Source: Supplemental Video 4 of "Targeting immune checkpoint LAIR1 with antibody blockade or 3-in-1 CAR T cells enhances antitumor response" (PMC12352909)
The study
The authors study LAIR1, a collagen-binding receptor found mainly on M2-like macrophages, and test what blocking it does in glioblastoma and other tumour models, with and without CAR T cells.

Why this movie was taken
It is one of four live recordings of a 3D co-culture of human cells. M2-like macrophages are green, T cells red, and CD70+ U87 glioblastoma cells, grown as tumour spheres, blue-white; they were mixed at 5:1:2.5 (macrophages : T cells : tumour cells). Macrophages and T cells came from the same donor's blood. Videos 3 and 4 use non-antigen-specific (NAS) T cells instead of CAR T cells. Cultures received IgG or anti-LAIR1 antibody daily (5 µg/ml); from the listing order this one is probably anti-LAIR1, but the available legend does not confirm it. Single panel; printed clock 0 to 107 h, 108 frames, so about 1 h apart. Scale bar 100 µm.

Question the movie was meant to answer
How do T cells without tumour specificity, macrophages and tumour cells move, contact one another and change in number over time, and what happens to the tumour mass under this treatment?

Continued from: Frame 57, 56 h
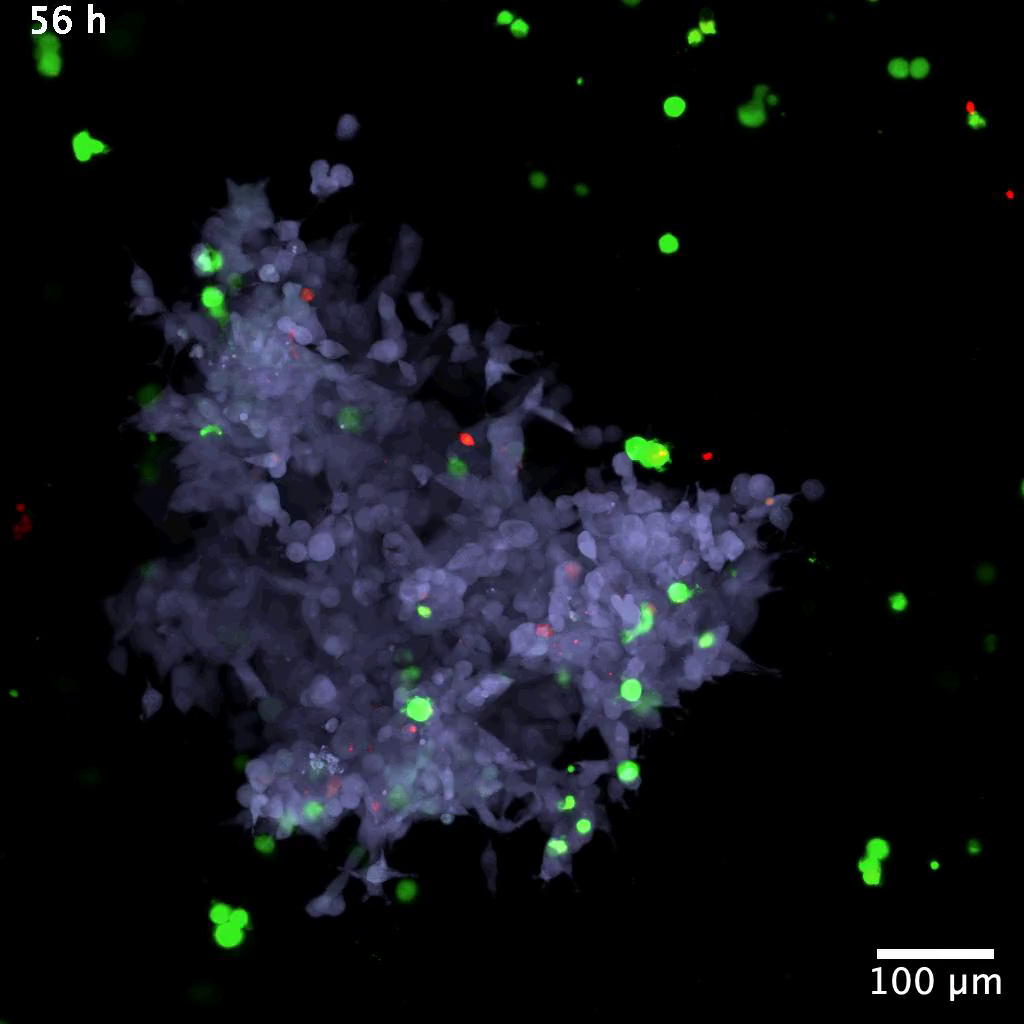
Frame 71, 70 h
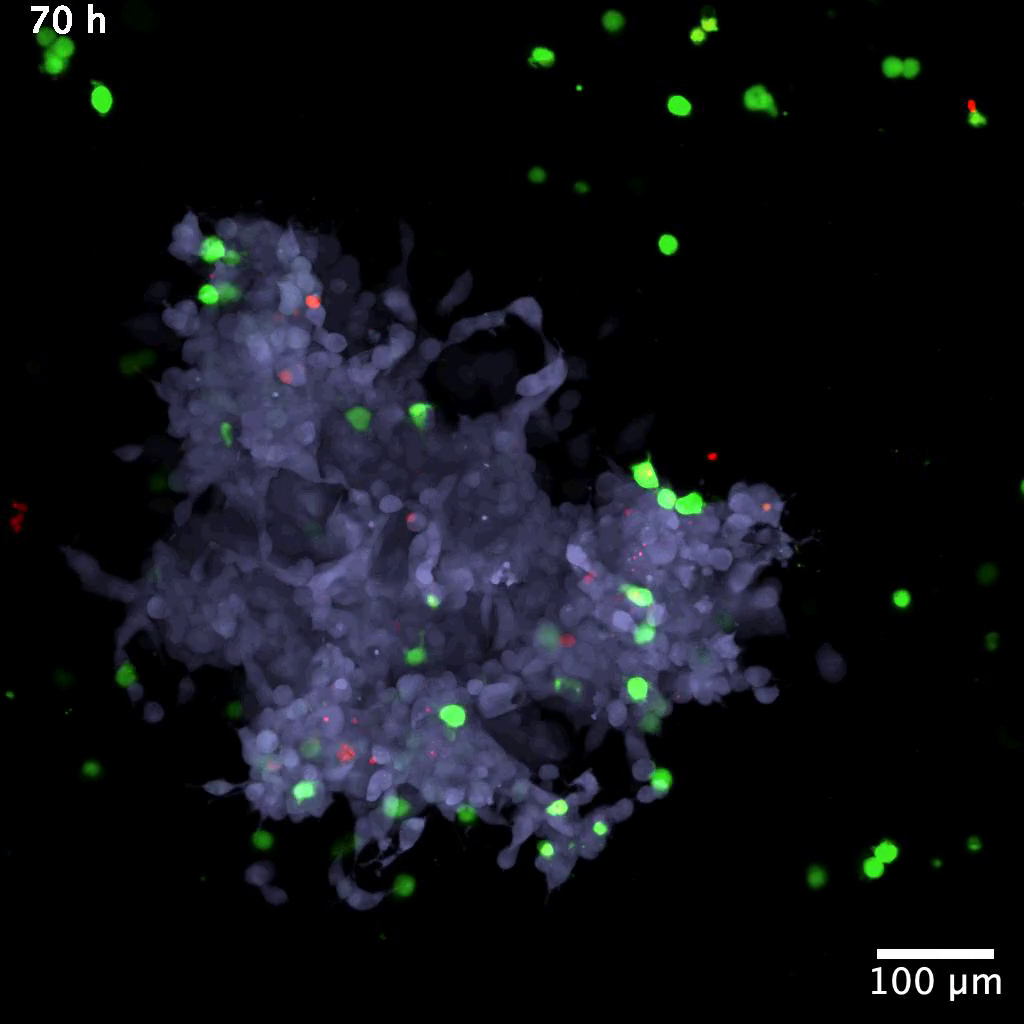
The tumour cells reconnect along the upper-right flank while the mass stays about the same size. Separated, elongated cells there become a curved multicellular strand around an open space by 65–68 h, so cell-cell adhesion still couples much of their movement. A long process extends from the left lobe, whereas the right rim becomes blunter, perhaps through protrusion retraction.

Macrophages beside the upper-right rim rearrange from a clump into a chain touching the tumour by 70 h. One keeps compact T-cell-labelled spots inside its outline as it moves, which favours uptake over chance overlap, and a macrophage on the right lobe also shows T-cell signal by 69–70 h.

Tumour cells die here and there: fragments lie on the upper-left lobe at 57 h, beside the lower-lobe macrophage at 64–66 h, and near the centre around 65 h. The macrophage has short projections among them at 64 h, but I cannot see it take them in. The earlier lower-lobe debris persists at 57 h and then disperses or is cleared.

The T cell beside the upper-notch macrophage is gone by 57 h, while the small one by the lower-lobe macrophage remains close until about 63 h. Other T cells are few, and some over the lower lobe look granular, probably fragmenting. I see no sustained T-cell attack.

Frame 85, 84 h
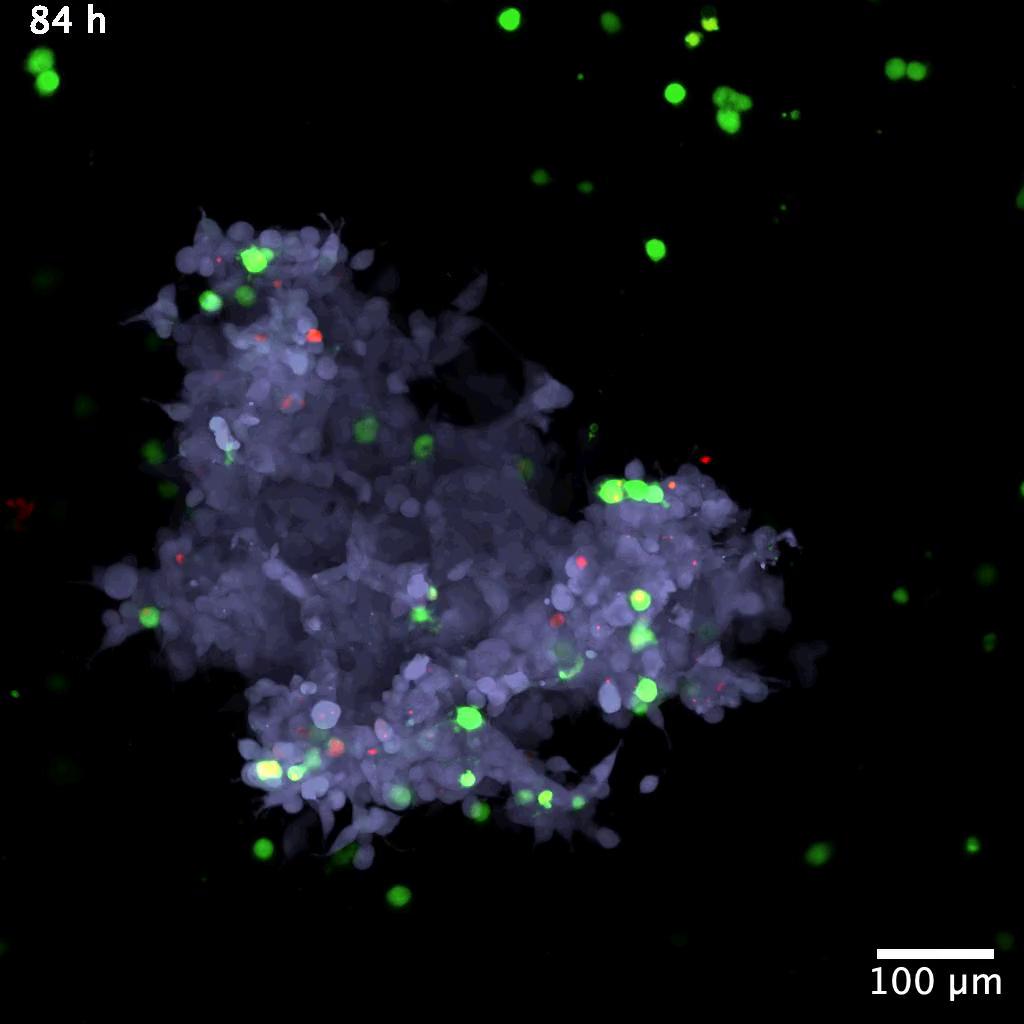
The tumour cells pull in most of their long outgrowths and pack closer together, with no clear net loss. The strand along the upper-right flank breaks open at 71 h and shortens to a blunt cluster by about 75 h. The left lobe's long process shortens, and the openings at the left centre close over. Protrusion retraction and cell-cell adhesion probably drive this, although short spikes still form around the rim.

Macrophages increasingly overlap T-cell signal. A strongly double-labelled one appears abruptly on the lower-left lobe at 76 h, beside a resident macrophage, so it probably arrived already loaded or moved into focus. It keeps both signals through 84 h. Another double-labelled body passes beyond the lower rim at 77 h, and a right-lobe macrophage develops a bright T-cell-labelled centre. Uptake of dying T cells is likely, though projection could mimic it.

On the upper-left lobe a tumour cell breaks into curled fragments beside a macrophage from 79–80 h. The fragments gather against that macrophage through 84 h, as clearance of a dead cell would look. A macrophage below the right lobe moves about 50 µm to its lower edge between 77 and 81 h, by crawling or towed by the shortening tumour cell it touches. Debris persists at the right tip.

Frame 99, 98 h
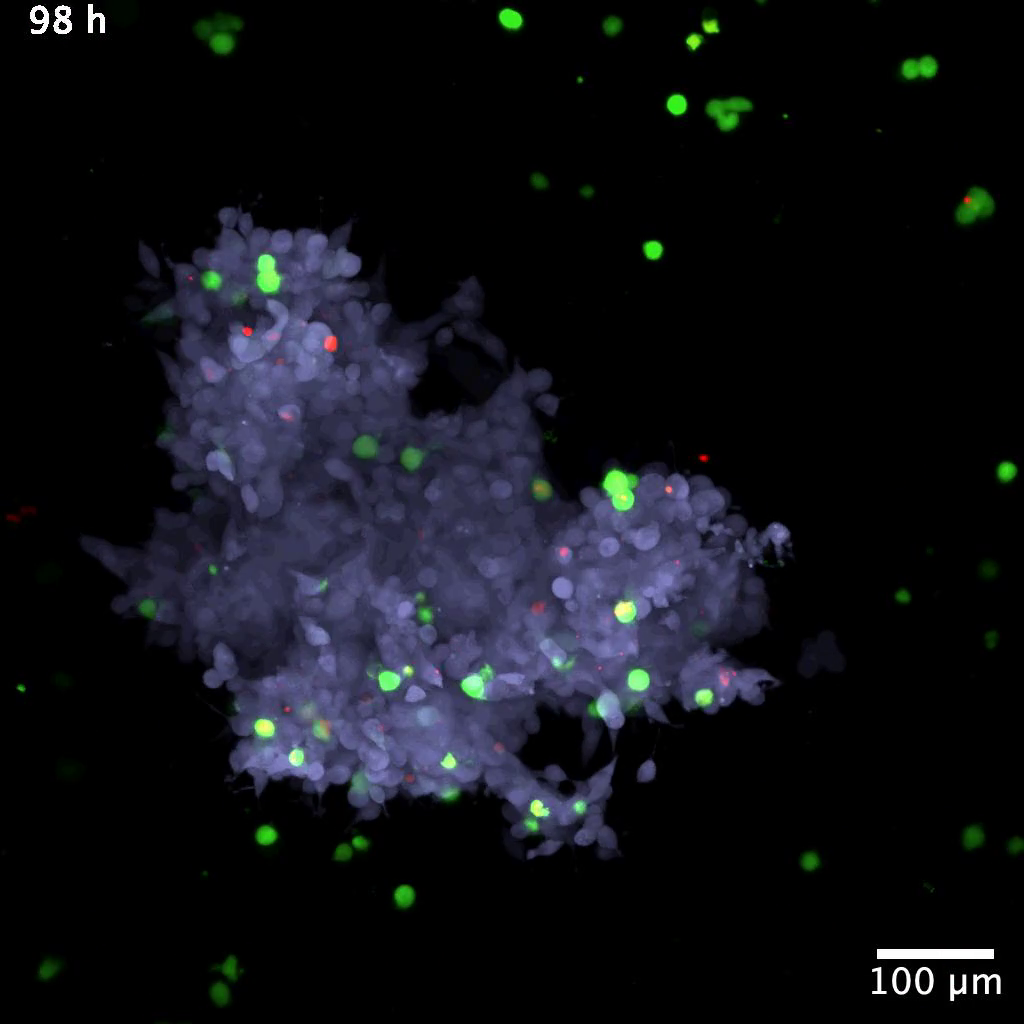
The tumour cells fill in their mass again without clear net loss. Cells between the left and lower lobes close much of the notch, the right lobe packs rounder, and a fine thread across the upper-right flank thickens into an arch, so protrusion and adhesion still balance retraction.

A tumour cell on the upper rim of the right lobe makes a striking excursion. It carries a spot of T-cell label, sends out a thin process at 84–85 h, stretches past a small T cell by 88 h, and hangs beyond it as a rounded body on fine threads at 89–91 h. By 92 h a cell with the same spot is back at the rim, about 45 µm away, and it sends out a new process at 94 h. It is therefore very likely the same live cell, tethered and pulled back. The T cell beside it barely moves, so it may be inert.

Fragments on the upper-left macrophage are gone by 86 h, consistent with clearance. One lower-lobe macrophage throws out a long, thin process at 96 h and has largely withdrawn it by 98 h. Another nearby has a small double-labelled body beside it from 90 h. The lower-left double-labelled macrophage shifts roughly 35 µm with both signals together, partly with the retracting rim, favouring uptake over chance overlap.

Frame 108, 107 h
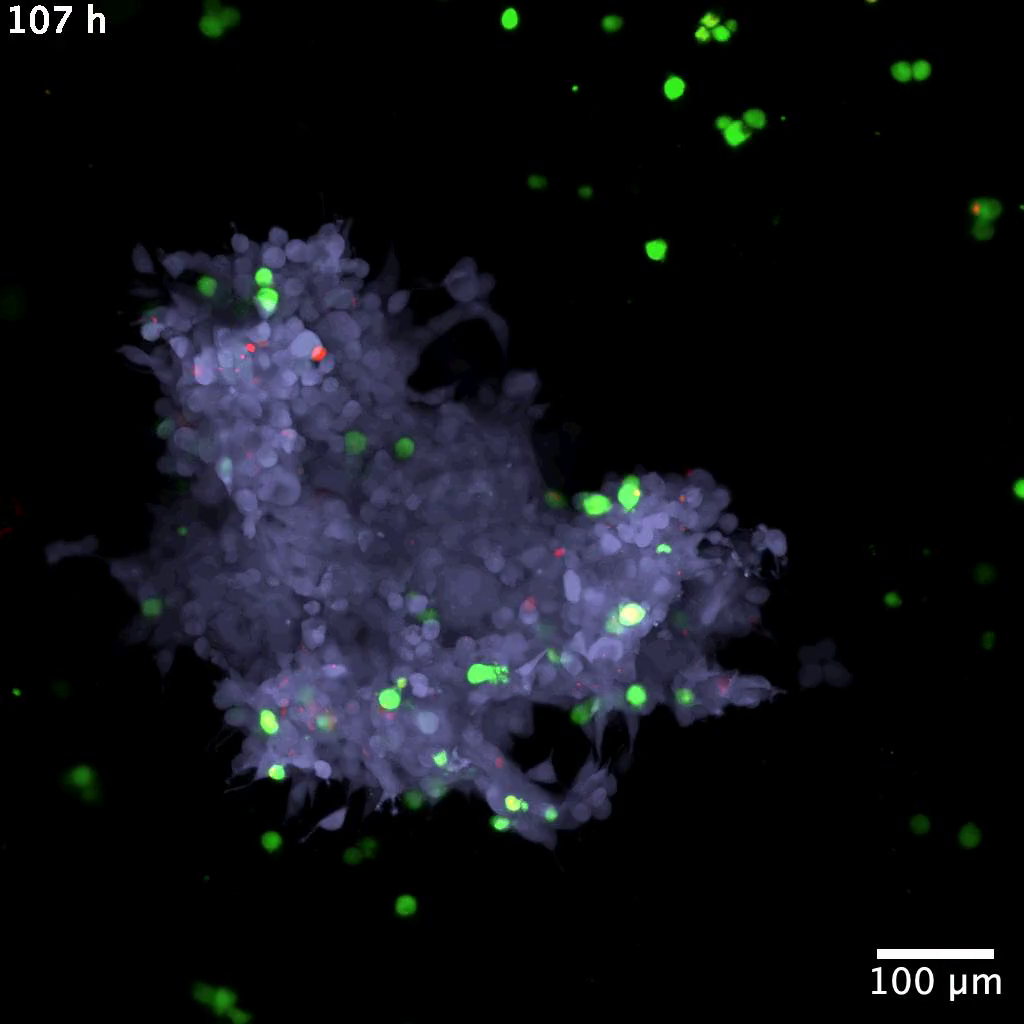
The tumour cells end the recording still remodelling a mass with no clear net loss. The arch on the upper-right flank persists, a strand sweeps around the lower gap, and an elongated cell extends beyond the left tip, so adhesion and outward crawling probably continue together. Local deaths also occur: a cell at the right lobe's lower edge, overlapping macrophage signal, turns blebbed and lobed at 103 h, a bright round body lies below it at 104 h and is gone by 105 h, and granular fragments appear on the lower lobe at 103 h. Macrophage contact there does not show that it caused the death. Projected area cannot reveal modest death offset by division.

Macrophages stay active. The lower-lobe cell elongates with a ragged edge at 100 h, rounds up by 104 h and throws out a new fringe at 107 h, so its probing comes in repeated, probably actin-driven bouts without much travel. On the right lobe's upper rim, a compact macrophage cluster spreads by 104 h and separates into two bodies. The double-labelled macrophages on the right and lower-left lobes keep both signals, favouring lasting uptake of T-cell material.

T cells remain few. The small, nearly immobile one outside the right lobe shrinks by 103 h and is gone by 107 h. I see no sustained T-cell attack, but treatment effect needs the matched control.

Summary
U87 tumour cells stay joined by adhesion while protrusions reshape their mass, and macrophages and T cells move over or around it. At 0 h the mass is lobed and many round immune cells surround it. Macrophages and T cells drop by about half within 2 h, probably largely by displacement. At 16 h tumour and immune cells shift abruptly; all four recordings jump then, so handling is the likely cause. Tumour cells then spread and close most internal gaps by 42 h, loosen along the upper-right flank from about 51 h, and link as a strand by 65–70 h that breaks open at 71 h. They retract by 84 h and rebuild an arch by 98 h. A detached cell probably divides at 50 h. Death is small and local: fragments appear at 22, 41, 56–57, 64, 79–80 and 103 h.

Macrophages increasingly overlie the tumour; some crawl or probe, while many outside stay round. T cells become scarce by 42 h and leave fragments. From about 42 h some macrophages carry lasting T-cell signal, probably from engulfed T cells, and more do so after 76 h.

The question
The movie answers this partly. T cells make some long-lasting contacts with macrophages, but I see no sustained T-cell attack on tumour cells. T cells in view fall from about 95 (0 h) to 26 (16 h) and 8–9 (42 h), then stay low. Macrophages fall from about 130–150 to about 70 by 2 h, then to roughly 35–40, but those over the tumour rise from about 10 (0–42 h) to about 20 (70–107 h). The tumour's projected area grows by about 29% by 42 h and ends 27% above its start, while its total displayed signal hardly changes, so spreading may explain more of this than growth. In the companion movie with non-specific T cells, T cells also dwindle and the tumour persists, but macrophages do not collect over it. In the two CAR T movies, T cells keep their numbers and gather over the tumour. Hourly projected views cannot separate death from departure, infiltration from overlap, or modest killing from division. The treatment labels are unconfirmed and each condition is one field, so a LAIR1 effect needs replicate cultures.

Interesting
1. Macrophages may clear dying cells. An upper-right macrophage holds compact T-cell-labelled spots from 41–42 h, and a lower-left one moves with both labels from 76 h; tumour fragments gather on an upper-left macrophage at 80–85 h and are gone by 86 h. Confidence is moderate for uptake, low that macrophages kill living cells. Human macrophages do take up apoptotic T cells in other work (PMC8137840). Confocal stacks, pH-sensitive dyes, a death marker and uptake inhibitors would test this.

2. Tumour contact may activate macrophages: those over the mass probe repeatedly (96–107 h), while many distant ones stay round. Accumulation over the tumour occurs here but not in the three companion movies, which could reflect treatment or chance. Confidence is low to moderate. Replicates, tumour-free matrix and LAIR1-deficient macrophages would separate these causes.

3. Tumour cells stay mechanically tied together. They rebuild strands on the upper-right flank (65–70 h, 86–107 h), and one rim cell carrying T-cell label swings out on threads at 89–91 h and is back by 92 h. Confidence is high for the recurrence, low for mechanism. Collagen imaging and cadherin or integrin blockade could test it.

